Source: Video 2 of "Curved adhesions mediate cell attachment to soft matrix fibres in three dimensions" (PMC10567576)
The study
The authors culture cells on surfaces carrying vertical nanostructures that bend the plasma membrane, and on matrix fibres, to ask how membrane curvature relates to integrin-based adhesion and which proteins take part.

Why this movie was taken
It follows two proteins over time in the same live U2OS cell sample on a regular array of SiO2 nanopillars coated with vitronectin, a ligand of integrin αvβ5. Both panels show the same field. Left: ITGβ5-GFP (integrin β5). Right: RFP-FCHo2 (labelled FCHo2-RFP), an early endocytic protein with a curvature-sensing F-BAR domain. Both are in greyscale, brighter meaning more fluorescence. White and yellow circles, at the same positions in both panels, mark two groups of pillars the authors selected by their ITGβ5 signal. Live-cell fluorescence imaging, 15 s per frame, 89 frames; the printed clock runs from 00:00 to 22:00, which fits minutes:seconds (the caption says seconds). Scale bar 5 µm.

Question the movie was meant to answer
How does the FCHo2 signal at individual nanopillars behave over time, and how does it relate to the ITGβ5 signal at the same pillars?

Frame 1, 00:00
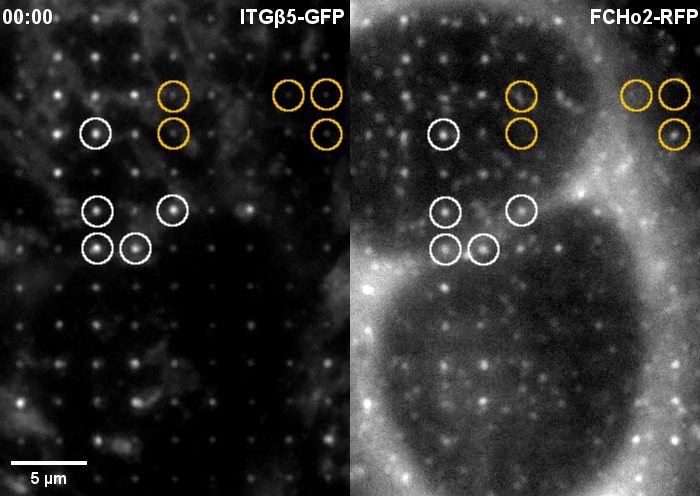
These U2OS cells rest on vitronectin-coated nanopillars about 2.5 µm apart, and each pillar presses the basal membrane inward and wraps it into a steeply curved sheath. Integrin αvβ5 spans that membrane and binds vitronectin outside. In other work, FCHo2 binds and bends membrane through its F-BAR domain and helps start clathrin-coated pits, which usually come and go within a minute or so. The movie asks whether FCHo2 at a pillar turns over like this or persists, and whether that depends on how much β5 is there.

At the start, β5 already marks most pillars, though unevenly, so adhesion at curved membrane is established. Fainter β5 patches between pillars may be adhesions on flat membrane. FCHo2 sits at many of the same pillars but also in off-lattice puncta, probably ordinary endocytic sites. Its diffuse cytosolic pool surrounds two dark ovals, about 17 µm across, that are probably nuclei excluding it.

All five β5-rich pillars (white) carry an FCHo2 spot. Among the β5-poor ones (yellow), one has a clear spot despite little β5, one a faint smear, and the other three little or none. The two proteins are thus associated but not strictly coupled; one frame cannot show which FCHo2 spots last.

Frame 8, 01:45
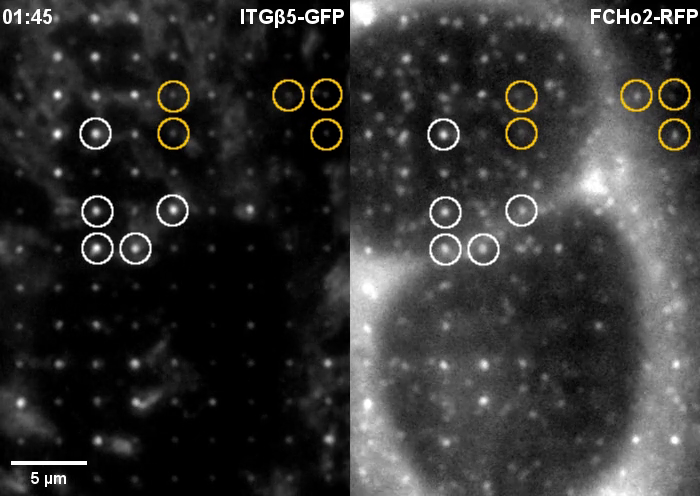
Over these 105 seconds, FCHo2 turns over at some pillars while integrin β5 hardly changes, so the two proteins exchange on different timescales. All five β5-rich pillars (white) keep an FCHo2 spot throughout; four change little, and the lower-left one brightens by about a third with only a slight β5 gain. That could mean a stable FCHo2 pool held at the adhesion, or repeated loading that 15 s sampling does not resolve.

The β5-poor pillars (yellow) are less steady. One that began nearly empty gains an FCHo2 spot by about 01:00 and still has it; the one with the clear spot dims, and the smear has faded. An unmarked pillar just below the white group, with modest β5, loses about half of its bright FCHo2 spot within about a minute while most of its β5 remains. Off-lattice puncta also reshuffle, as expected of endocytic sites. Curved membrane thus seems able to recruit FCHo2 with little β5, and a fall in FCHo2 need not remove β5. Whether β5 prolongs FCHo2's stay needs longer observation.

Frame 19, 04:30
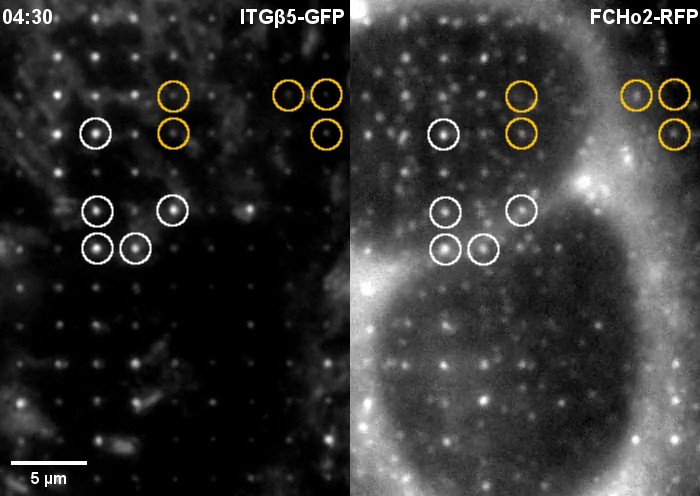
FCHo2 loads onto a β5-poor pillar while the β5-rich ones keep theirs over the next 165 seconds. FCHo2 stays at all five β5-rich pillars (white) and brightens a little further at the lower-left one, while β5 there is nearly steady. Persistence over more than four minutes exceeds the usual life of a single clathrin-coated pit, about one minute in other cells (PMC2731173), so these spots probably reflect either a retained FCHo2 pool or continual replacement at the same curved site; brightness alone cannot separate them.

At β5-poor pillars (yellow), FCHo2 is less consistent but not always brief. The lower pillar of the left pair gains a clear spot by about 02:00 and keeps it. The left pillar of the right-hand trio holds a weaker spot throughout, and the lower right pillar's spot stays bright to about 03:30, then weakens without leaving. The other two remain nearly empty. Conversely, FCHo2 dims by about a quarter at an unmarked β5-rich pillar beneath the lower nucleus while its β5 remains. High β5 thus seems to favour FCHo2 persistence without fixing its amount.

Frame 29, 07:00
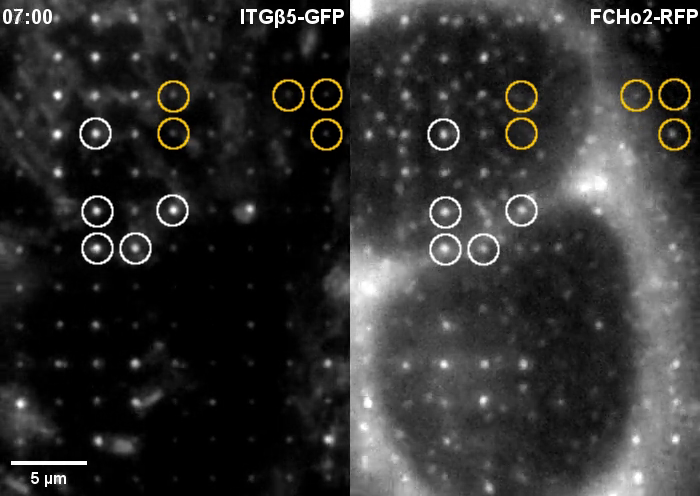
FCHo2 leaves one β5-poor pillar after a stay of minutes while it holds at the β5-rich ones. At the lower pillar of the left yellow pair, the spot that formed by 02:00 stays bright to about 05:45, fades from 06:15 and is gone at 07:00, a stay of roughly four minutes and so longer than a typical single coated pit. Its β5 rises slightly during the stay and falls back as FCHo2 leaves, so a small linked change is possible there. The left pillar of the right-hand trio also loses much of its weak spot, while the lower right one recovers by 05:00 and is still occupied at 07:00, as it has been since the start. All five β5-rich pillars (white) keep FCHo2, now for seven minutes.

The pillars themselves are rigid, so these losses more probably reflect disassembly of an endocytic assembly than flattening of the membrane, though membrane is not labelled here. Under the lower nucleus, an unmarked pillar with only weak β5 strengthens its FCHo2 spot to a peak near 06:15, so abundant β5 is not needed for recruitment. β5 on the white pillars barely changes.

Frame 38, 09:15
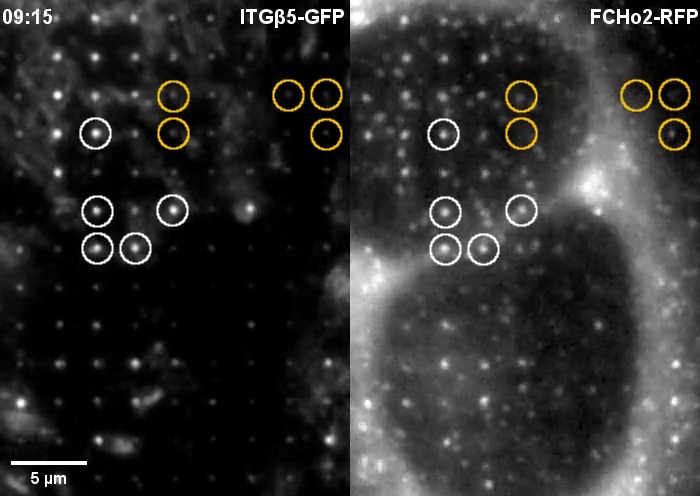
FCHo2 redistributes among neighbouring β5-poor pillars while remaining at all five β5-rich pillars (white), now for more than nine minutes. Under the left side of the lower nucleus, one pillar with moderate β5 loses more than half of its FCHo2 between about 08:15 and 09:15, while the weak-β5 pillar directly below it gains a strong spot over the same minute. β5 at both is unchanged, which fits endocytic assemblies forming and coming apart locally without an accompanying change in adhesion. A weak-β5 pillar on the right side also empties by 09:00. The unmarked pillar that peaked near 06:15 falls back by about a third by 07:45, but stays occupied.

Among the β5-poor pillars (yellow), the lower right one keeps a clear FCHo2 spot to about 08:30, then dips by nearly half without emptying. The left pillar of the trio loses its remaining signal, whereas the upper pillar of the left pair begins to regain a modest spot. The β5-rich pillar under the lower nucleus also varies in FCHo2, though a spot remains and its β5 holds. High β5 therefore goes with longer FCHo2 occupancy, but the amount of FCHo2 can still vary over a stable adhesion.

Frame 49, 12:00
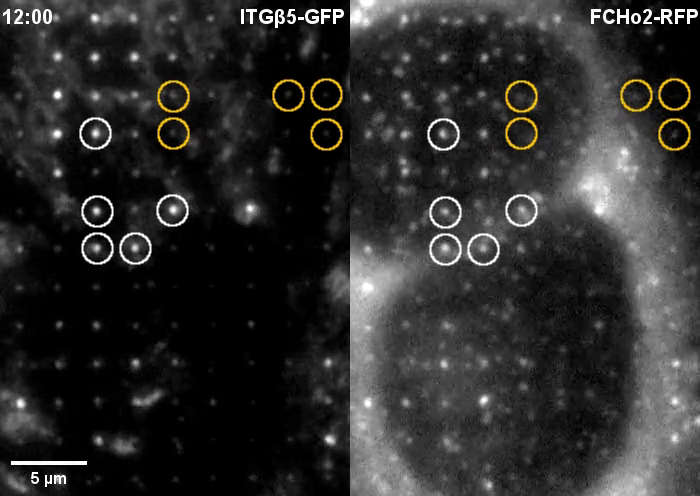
A β5 adhesion begins to come apart at one pillar after its FCHo2 has left, while all five β5-rich pillars (white) stay occupied, now for twelve minutes. Under the left side of the lower nucleus, the pillar whose FCHo2 fell around 09:00 loses almost all the rest, and its β5, steady until about 10:15, then falls by roughly a third by 12:00. FCHo2 loss here precedes β5 loss by more than a minute; one such case is suggestive, not proof that one causes the other. The weak-β5 pillar directly below keeps its new FCHo2 spot.

At the lower right yellow pillar, FCHo2 recovers by about 10:15, stays clear to 11:15 and then falls by more than half by 12:00, although a weak spot remains. This is a partial cycle of loss and regain, consistent with continual exchange at one curved site. The upper pillar of the left pair carries a modest spot around 09:30 to 10:15, and the left one of the trio, empty at 10:00, is faintly occupied again at 12:00. A β5-rich pillar where an elongated β5 patch begins also keeps one of the brightest FCHo2 spots, as it has from the start. β5 on the white pillars changes little, although a steady signal could still hide exchange of individual integrins.

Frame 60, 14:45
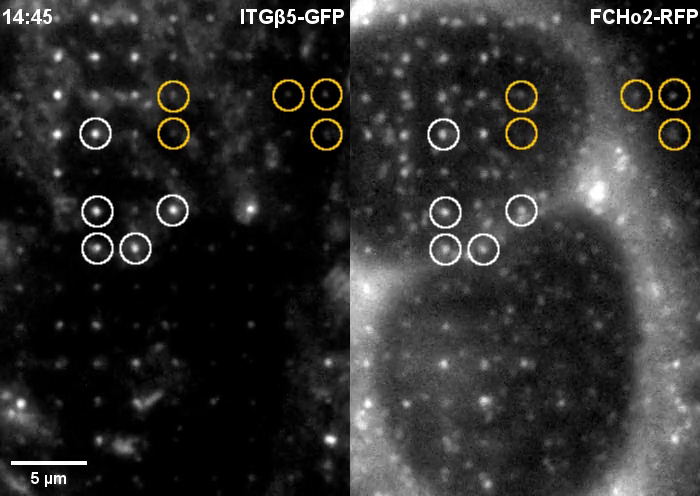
Neighbouring β5-poor pillars load and release FCHo2 on independent schedules, while all five β5-rich pillars (white) stay occupied, now for almost fifteen minutes. At the lower right yellow pillar, FCHo2 is bright again by 13:00, stays to about 14:15 and within 30 seconds has faded to a smear, its first near-complete loss after more than fourteen minutes of fluctuating occupancy. The pillar directly above it gains a spot from about 12:30, clear by 13:15, and keeps it as its neighbour empties; the left pillar of the trio regains one too. The upper pillar of the left pair empties briefly near 13:00 and then refills. This asynchrony argues against focus drift or a cell-wide change in FCHo2 supply, and suggests that each curved site starts and ends its own endocytic assembly, with some chance in the timing.

Under the left side of the lower nucleus, the pillar that lost FCHo2 first has by 13:00 also lost about half of its β5, while the weak-β5 pillar below it keeps a bright FCHo2 spot, so low β5 does not always mean a short stay. Near the lower edge of that nucleus, a β5-rich pillar dims in both proteins. β5 on the white pillars changes little, whereas a β5 patch beyond the upper nucleus changes shape.

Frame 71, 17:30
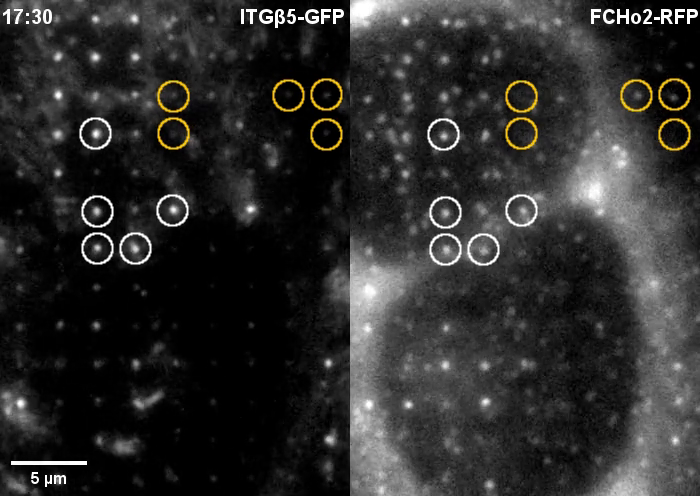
FCHo2 completes another cycle at a weak-β5 pillar, while all five β5-rich pillars (white) stay occupied, now for over seventeen minutes. Under the right side of the lower nucleus, a modest FCHo2 spot on a weak-β5 pillar brightens to about 16:00, dims by 16:30 and is nearly gone by 17:30. Nearby pillars keep theirs, so this again looks like local assembly and release. Among the β5-poor pillars (yellow), the lower right one is now empty, but the one above it dips near 16:00 and has refilled by 17:30, and the left one of the trio keeps a modest spot. The upper pillar of the left pair holds its spot to about 16:30 and is empty by 17:15.

β5 begins to leave a strong adhesion: the unmarked β5-rich pillar left of the uppermost white one loses about a quarter of its β5 from 15:30 to 17:30, while its FCHo2 stays. FCHo2 can thus outlast a falling β5 pool, the reverse of the order seen earlier under the lower nucleus. The white pillars' β5 changes little while their FCHo2 varies modestly, which fits a lasting adhesion with a more dynamic FCHo2 pool.

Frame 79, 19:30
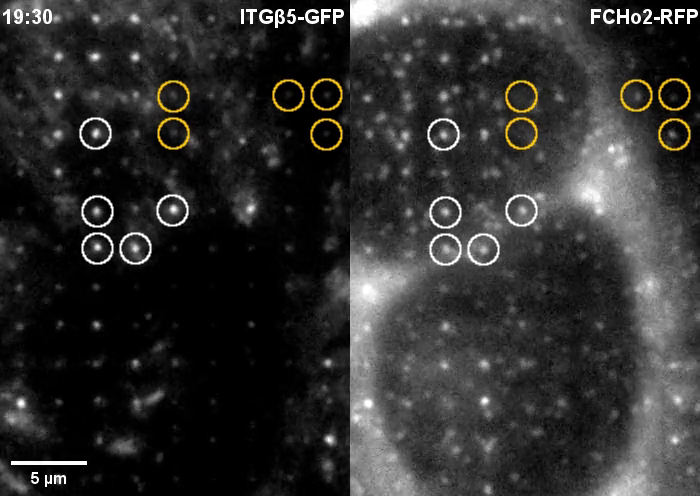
FCHo2 reloads at one β5-poor pillar and leaves another within the same two minutes, while all five β5-rich pillars (white) stay occupied, now for more than nineteen minutes. The lower right yellow pillar, empty at 17:30, regains a spot from about 18:15, clear by 18:45, and still holds it, with no clear lasting β5 gain. The pillar directly above it does the opposite, losing most of its spot by 18:45 and only starting to refill at 19:30. The left pillar of the trio keeps a modest spot throughout, and the left pair stays nearly empty. Repeated return to these sites supports curved membrane serving again and again as a platform for endocytic assembly.

Under the left side of the lower nucleus, the weak-β5 pillar that loaded before 09:00 keeps a bright FCHo2 spot to about 18:15, then loses more than half of it by 18:45, though a spot remains. That is more than nine minutes of strong occupancy with little β5. FCHo2 also dips at the lower-left white pillar near 19:00 and recovers while its β5 holds. Even the persistent pools therefore vary, probably through exchange or partial disassembly over a lasting adhesion.

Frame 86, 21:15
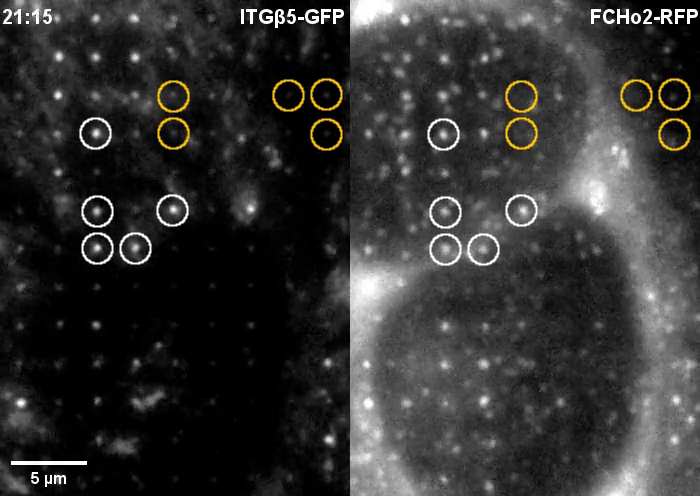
FCHo2 leaves two β5-poor pillars and builds up on others, while all five β5-rich pillars (white) stay occupied, now for more than twenty-one minutes. At the lower right yellow pillar, the spot that returned around 18:15 is nearly gone by 20:00, a stay of about a minute and a half. The pillar above it carries a spot from about 20:00 to 21:00 and is weakening at 21:15, and the left pillar of the trio fades out by about 20:45 after more than seven minutes of modest occupancy.

Under the right half of the lower nucleus, FCHo2 reloads on the pillar that emptied at 17:30 and is strong by 21:00, although its β5 has fallen steadily and is now barely detectable. The weak-β5 pillar on the left side also regains a clearer spot. Left of the uppermost white pillar, β5 continues to fall to about half its early level while FCHo2 there persists.

β5 on the white pillars changes little. Curved membrane thus seems to support repeated FCHo2 assembly with little β5, whereas β5-rich adhesions are associated with more continuous occupancy. This correlation cannot show whether β5 retains FCHo2, FCHo2 supports β5, or both follow local membrane shape; exchange within steady spots also remains unresolved.

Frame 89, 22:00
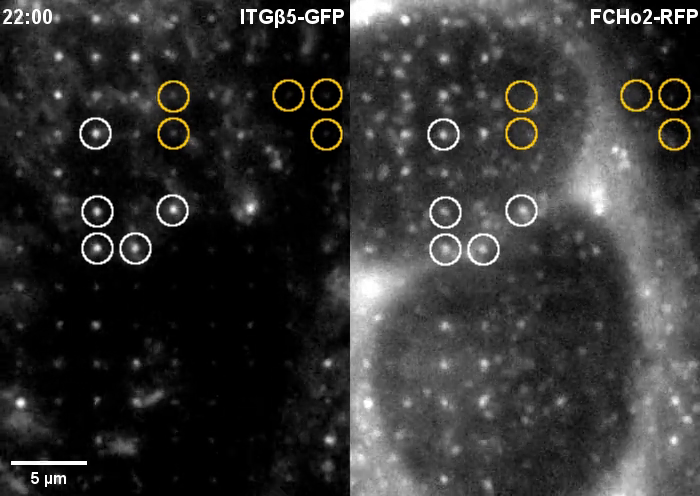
FCHo2 barely redistributes over these last 45 seconds, so the contrast between the pillar groups stands at the end of the movie. All five β5-rich pillars (white) still carry FCHo2, having held it at varying levels for 22 minutes. Among the β5-poor pillars (yellow), the weak spot at the upper right one fades further, and the others stay nearly empty, with no new cycle at the lower right one. Under the lower nucleus, FCHo2 remains on the pillar with barely detectable β5 and, somewhat dimmer, on the β5-rich pillar at the end of the elongated β5 patch. Small FCHo2 puncta in the cytoplasm-rich zone beside that nucleus still reshuffle, so endocytic sites remain active.

A small β5 spot between pillars loosens into a diffuse patch while β5 on the white pillars holds, so some flat-membrane β5 can be remodelled within a minute. Overall, curved membrane can host FCHo2 repeatedly with little β5, whereas β5-rich pillars keep it nearly continuously. Photobleaching recovery could test for exchange within those steady spots, and depleting either protein could test which depends on the other.

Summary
Each vitronectin-coated pillar is expected to bend the basal membrane into a curved sheath where integrin αvβ5 can adhere and FCHo2 can bind. From 00:00, β5 marks many pillars unevenly, and most strong adhesions last the full 22 minutes. FCHo2 is more dynamic. At all five β5-rich pillars (white) it varies in brightness but is always present. At every β5-poor pillar (yellow) it is at some time absent, but stays range from about a minute to many minutes. The lower pillar of the left pair gains a spot by 02:00 and loses it by 07:00. The lower right pillar holds a fluctuating spot until 14:15, empties, and reloads only from about 18:15 to 19:45. Its upper neighbour loads from 12:30, before it empties, so timing is local. Probably each site assembles and dismantles its own endocytic machinery, while β5-rich sites hold or continually replace FCHo2. Some diffuse β5 patches between pillars change shape; the two elongated ones under the lower nucleus are as lasting as the pillar adhesions.

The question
FCHo2 is continuous at the selected β5-rich pillars and intermittent at the β5-poor ones, mostly without matching β5 changes. The white circles show the persistence at any time; the lower right yellow pillar, occupied at 10:30, empty at 17:00, occupied at 19:15 and empty at 20:30, shows the turnover. The relation extends beyond the ten circles: across about a hundred pillars, those with more β5 hold FCHo2 for more of the movie (rank correlation about 0.85). The fifth with most β5 carry it nearly throughout, and those with least almost never do. It is not strict, since some weak-β5 pillars under the lower nucleus hold FCHo2 for many minutes. Unequal wrapping is an unlikely sole cause: in the study's companion movie of another cell, membrane dye gathers at nearly every pillar and varies less than twofold while β5 varies about fivefold. The pillars were selected, the yellow ones lie where diffuse FCHo2 is lower, and neither causation nor molecular exchange can be read from brightness.

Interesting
First, FCHo2 barely marks flat β5 patches. Along the elongated patch under the lower nucleus it is only about a tenth to a fifth above its surroundings, although the pillar at its end is among the brightest. The second patch gathers a few FCHo2 puncta late on. FCHo2 can assemble on flat membranes rich in PI(4,5)P2 in other work (PMC8798043), so flatness alone need not exclude it. I am fairly confident of the mismatch, less of the reason. Test: compare wild-type and curvature-binding-deficient FCHo2 on flat and pillared areas.

Second, the two proteins leave pillars in different orders. Left of the uppermost white pillar, β5 falls by more than half from 15:00 to 22:00 while FCHo2 stays. Under the left side of the lower nucleus, FCHo2 leaves one pillar by about 09:15, and its β5 then halves between 10:15 and 13:00. Near that nucleus's lower edge both decline together. Pillar adhesions are thus not all permanent, and FCHo2 may either outlast or precede β5 loss. Confidence is moderate: nearby pillars stay bright, which argues against bleaching. Test: quantify both signals with a membrane marker over an hour.

Third, diffuse β5 gathers around the bright pillar above the lower nucleus, is clear by 07:00, peaks near 14:00 and largely remains, as β5 on the pillar itself also rises. A curved adhesion might seed a flat one, or a patch may have moved in. Confidence is low. Test: image β5 with paxillin or a flat clathrin lattice marker.

